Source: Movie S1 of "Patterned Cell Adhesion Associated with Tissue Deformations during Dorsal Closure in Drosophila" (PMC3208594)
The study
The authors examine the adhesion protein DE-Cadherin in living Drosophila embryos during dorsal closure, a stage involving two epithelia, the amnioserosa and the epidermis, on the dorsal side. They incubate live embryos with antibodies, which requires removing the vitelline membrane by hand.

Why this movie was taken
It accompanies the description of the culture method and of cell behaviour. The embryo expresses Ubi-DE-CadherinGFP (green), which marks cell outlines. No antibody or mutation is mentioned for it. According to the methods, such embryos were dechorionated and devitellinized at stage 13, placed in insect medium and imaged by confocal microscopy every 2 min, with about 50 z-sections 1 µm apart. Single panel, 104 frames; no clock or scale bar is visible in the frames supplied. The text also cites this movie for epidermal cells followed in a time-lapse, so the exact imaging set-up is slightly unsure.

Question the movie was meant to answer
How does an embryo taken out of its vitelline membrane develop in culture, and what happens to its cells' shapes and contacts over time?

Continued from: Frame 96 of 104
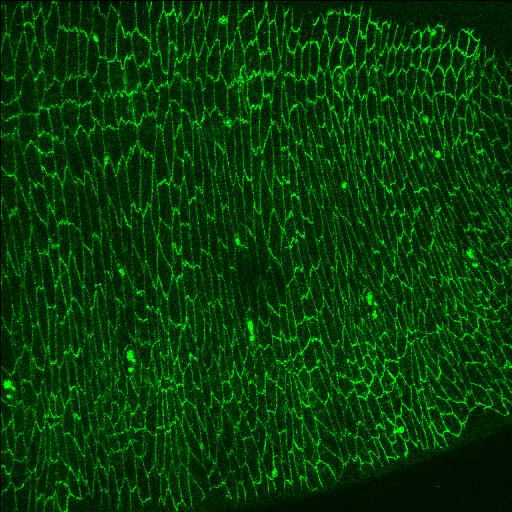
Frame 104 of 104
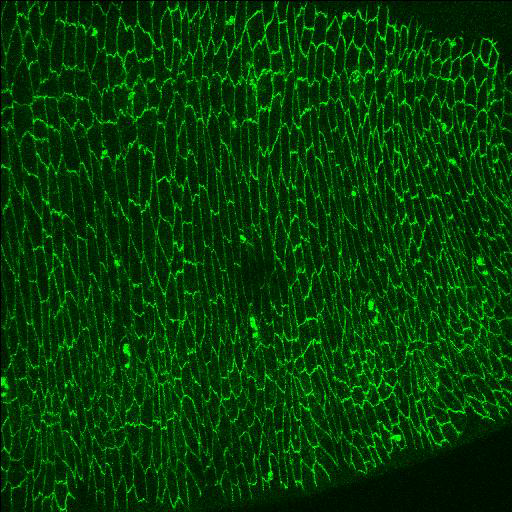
Closure is essentially complete in the visible part, and the joined epidermis now holds together as one sheet. The rows of short cells bordering the seam stay continuous, with no gap reopening and no amnioserosa apex returning. Lateral cells remain strongly elongated dorsoventrally, so relaxation is still mostly confined to cells near the former leading edge.

The residual convergence I noted has stalled: landmarks near the seam and lateral DE-Cadherin-rich clusters stay almost the same distance apart. The whole embryo turns slightly in the plane. Allowing for that, tissue near the seam lengthens along the body by about 6–7%, but the lateral epidermis by only 1–2%. The lengthening therefore now falls mostly near the seam, the reverse of the previous interval; tilt or curvature could contribute. A few DE-Cadherin-rich spots beside the seam persist and brighten slightly, so they may be small specialised cells rather than fading junctional remnants. The rosette I followed remains closed.

Overall, this embryo can pulse, converge, zipper and seal without its vitelline membrane.

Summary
Dorsal closure works by coupling two epithelia: amnioserosa cells shrink, epidermal flanks stretch over them, and DE-Cadherin contacts hold both together. Known drivers are actomyosin pulses and a leading-edge cable, neither visible here. Times assume 2 min per frame.

Over the first 40 min (frames 1–20), amnioserosa cells pulsed, their contacts buckling and straightening, yet the sheet already shrank. The canthus came about 30% nearer to one small cell before that cell apparently delaminated at about 38 min, while the near leading edge hardly moved. Both flanks then converged, quickening at about 60–70 min and holding a nearly constant speed to about 110 min (frames 35–56), while the canthus left a DE-Cadherin-rich line. That line probably held compressed amnioserosa, because the definitive thin seam lagged behind the open corner (frame 56). Amnioserosa apices were no longer resolved by about 138 min (frame 70), and the visible seam was essentially joined by about 164 min (frame 83). Leading-edge cells shortened into blocks soon after joining, while cells behind them stayed elongated. The sheet held to the end, at about 206 min.

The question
The movie answers this partly. It clearly shows that one devitellinized embryo can pulse, converge, zipper and seal in culture (frames 1, 20, 43, 56 and 104). Amnioserosa cells go from large, fluctuating polygons to flattened strips and then disappear from the surface. Epidermal cells lengthen dorsoventrally, and those at the seam later shorten. Contacts stay continuous through folding, apparent delamination and the making of a new midline seam, without visible tears.

It does not show that rate or precision is normal, since there is no intact control, and 2 min sampling cannot time the fastest pulses. Closure beyond the field, the fate of the amnioserosa and DE-Cadherin turnover are also unseen. Roll affects some displacements, and deeper tissue came into the imaged depth abruptly just before frame 20.

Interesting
1. Amnioserosa contacts carry stronger DE-Cadherin signal as apices shrink, by at least a quarter per contact length (frames 24, 43 and 56), while epidermal contacts change less. The brightest contacts are clipped, so this is a minimum. Junctional material may be removed more slowly than area is lost: elsewhere, blocking Rab5 leaves amnioserosa cells with excess folded membrane and slows their constriction (PMC3077405). I am moderately confident; crowding, overlap and depth contribute. Unclipped total signal per contact could be measured in 3D, with and without blocked endocytosis.

2. After sealing, shortening is largely confined to cells bordering the seam (frames 70–83), then stops (frames 83–104). Losing the cable may release only that row, or it may actively contract. I am confident of the pattern, not the cause. Myosin imaging and laser cuts before and after sealing would separate these.

3. DE-Cadherin-rich clusters repeat along the lateral epidermis (frames 56 and 104), and rosettes of cells also appear in neighbouring stretches below them (frame 56). Regular cluster spacing suggests one group per segment, possibly sensory organs; the rosettes might be closing tracheal pits. The repetition is clear for the clusters, less so for the rosettes, and all identities are guesses. Co-imaging with segment, sensory-organ and tracheal markers would test them.

